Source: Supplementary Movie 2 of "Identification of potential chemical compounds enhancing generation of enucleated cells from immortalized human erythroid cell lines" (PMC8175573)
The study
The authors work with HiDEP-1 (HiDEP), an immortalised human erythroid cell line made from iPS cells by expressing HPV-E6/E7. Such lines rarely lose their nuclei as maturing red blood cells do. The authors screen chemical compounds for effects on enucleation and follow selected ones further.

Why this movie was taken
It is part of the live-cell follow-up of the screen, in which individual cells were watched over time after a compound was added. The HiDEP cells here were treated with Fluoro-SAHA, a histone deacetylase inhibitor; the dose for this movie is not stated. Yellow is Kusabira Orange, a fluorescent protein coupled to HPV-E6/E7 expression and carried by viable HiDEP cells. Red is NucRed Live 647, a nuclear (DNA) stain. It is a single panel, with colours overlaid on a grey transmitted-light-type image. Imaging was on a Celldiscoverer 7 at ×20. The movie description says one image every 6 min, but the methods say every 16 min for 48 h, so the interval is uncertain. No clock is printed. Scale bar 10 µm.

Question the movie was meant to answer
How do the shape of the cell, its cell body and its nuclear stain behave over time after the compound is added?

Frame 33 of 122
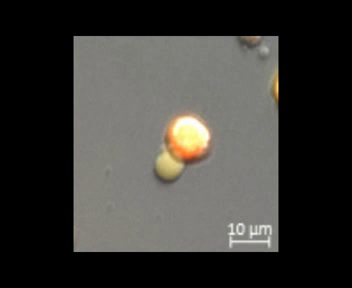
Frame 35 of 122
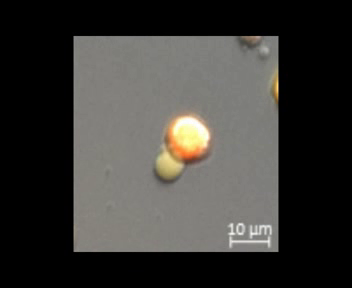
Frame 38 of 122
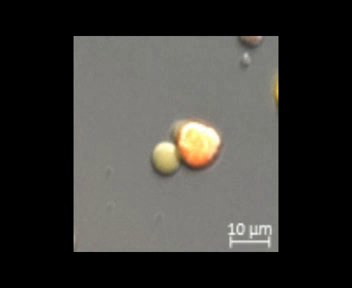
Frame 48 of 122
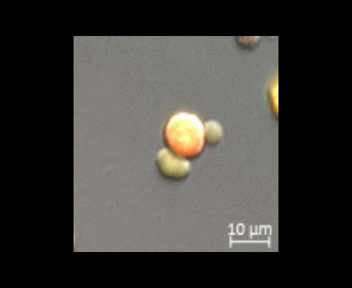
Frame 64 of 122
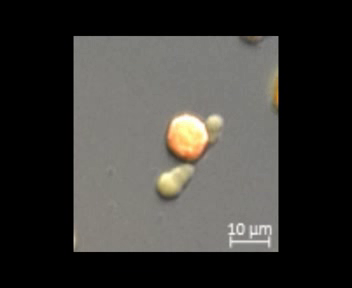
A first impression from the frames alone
Cytoplasm leaves in two pieces and most of the cell volume stays with the NucRed-positive body. Seen: one smooth sphere of about 7 µm stands out at 33 and a second of about 5 µm by 43-48, while the body remains about 11 µm across, large and KO-bright. Known: a normal reticulocyte takes most of the cytoplasm and the expelled nucleus has only a thin rim. Inference: the partition is close to reversed, and one cell makes two DNA-free bodies. This could be a low-yield, multi-site enucleation that produces undersized red cells, or apoptotic shedding of cytoplasm. An enucleation score based only on counting DNA-free bodies would count two events from one cell.

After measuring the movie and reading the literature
Nucleated body keeps most volume; cytoplasm leaves piecemeal
A drug-treated red-cell precursor pinches off one larger and one smaller nucleus-free blob while more than half of its volume stays with the nuclear-stained part, as also happens in the one cell of the authors' "standard enucleation" movie, which sheds mainly a single blob.

What could not be tested comes first: the nucleus cannot be separated from the cytoplasm inside the stained body, there is no untreated movie, and each mode is represented by one cell. Cause and mechanism therefore stay open.

What is seen: a HiDEP cell treated with Fluoro-SAHA is a smooth sphere, turns lumpy for one time point, then sheds nucleus-free material in two pieces. The 122 frames are about 25 images, each repeated five times. A sphere of 7-8 µm stands out at frame 33; a second of 4-5 µm is half hidden at 38-42 and clear at 43. Over seven usable time points the NucRed-positive body is 10.1-10.9 µm at a half-maximum edge, from an intact cell of 12.1-12.5 µm, or 11.6-11.9 from 13.0-13.5 µm at a lower edge. Its share of the starting volume is 0.53-0.67 or 0.66-0.72. The lobes had not joined by the end and keep constricting and re-rounding. The observation is confirmed.

The interpretation is partly supported. 'Most volume stays with the nuclear body' holds. 'Most cytoplasm stays' is untested, because red is clipped over about 70% of the body and a large nucleus could fill it. The large nucleated share is also not special to rupture: in the standard movie the body keeps 0.53-0.64 over six time points, with one main lobe. I first took the two splits to be equal; a threshold sweep does not bear that out (medians 0.62 v 0.61 at one edge, 0.71 v 0.59 at another). Late in the standard movie the body swells to 0.72-0.92, probably deterioration rather than partition.

Best reading: incomplete shedding of cytoplasm by protrusion from a large, immature cell. Apoptotic blebbing may contribute: a caspase inhibitor lowered enucleation, though the caspase-3 rise was not significant (p=0.056). True multi-site enucleation is less likely because the lobes are unstable, but their haemoglobin and fate are unknown.

The source paper already reports the core: multiple small enucleated cells from one cell, a large remaining body, DNA-free pieces and the microparticle reading. Fig 3a also shows a yellow-positive nucleated piece about as large as the enucleated one, plus a fragment, although Fig 1b expects a free nucleus to be yellow-negative. Normal enucleation leaves a thin rim on the nucleus. What remains new is a rough volume split in two cells, 2 of 2 above half, and an untested worry that one cell could be counted more than once.

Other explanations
1. Apoptotic blebbing with cytoplasmic shedding, about 45% likely to contribute (overlaps with the best explanation). For: lumpy stage, debris, QVD-OPH effect, late swelling and granularity of the Movie 1 body. Against: nucleus stays in one piece, body persists and stays KO-bright to 122, lobes lack DNA stain (authors argue the same); caspase-3 rise not significant.
2. True multi-site enucleation giving small reticulocytes, about 15%. For: lobes are DNA-poor; 91% of the sorted 'enucleated' fraction is glycophorin-A positive. Against: lobes keep deforming; no condensed nucleus is seen leaving. Glycophorin would also coat vesicles (inference).
3. Nearly normal separation of a very large nucleus with a thin rim, about 20%. For: red covers the body; HDAC inhibition is expected to decondense chromatin (general knowledge). Against: body is strongly KO-positive, but KO may enter nuclei (inference), so not decisive.
4. Projection, repeated-frame or scaling artefact, under 5%: the body size holds over 7 independently fitted time points.

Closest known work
PMC8175573 (opened, the source) is nearest: same event, same explanations. Left as new: only a rough volume split in two cells and the point that the standard movie also leaves over half of the volume with the nucleus.
PMC3614867 (opened in passages): normal human enucleation; nucleus leaves with a thin rim of cytoplasm and most membrane and cytoskeletal protein goes to the reticulocyte. Differs: no HDAC inhibitor and no multi-lobe shedding.
PMC3606290 (opened in passages): origin of HiDEP-1, inefficient enucleation, cell sizes; no multi-lobe shedding in passages read.
PMC4646491 (opened in passages): HDAC inhibitors block enucleation in a mouse-cell screen, the opposite direction; no volume split in passages read.
PMC11529606 and PMC7199003: abstracts only (one pyrenocyte plus one reticulocyte; abnormal erythroblast cytokinesis with SAO band 3).

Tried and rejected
Claim rejected: 'both modes split in almost the same proportion' - threshold-dependent. Measurements that went against or limit the reading: Movie 1 body rises to 0.72-0.92 of starting volume at frame 160 (swelling); Movie 2 body share 0.53 at one time point; half-maximum pieces sum to only about 78% at frame 35.
Bad fits, judged on the overlays: a check Movie 2 bodies at 75, 110 and 120 (0.93-1.01, 0.73-0.77, 0.28-0.54) and lobe 2 at 50, 85, 95; Movie 1 lobe at 95 at low thresholds and at 120-140 at half maximum; a check frame-40 body and small lobes. The a check medians include the bad bodies; the ranges quoted for Movie 2 do not. A check (misplaced seeds) discarded; a check watershed often merged pieces; a check hue segmentation cut the body in half (only lobe-2 areas at 45-50 used). A 12:11 pixel aspect would lower diameters about 4% without changing ratios.

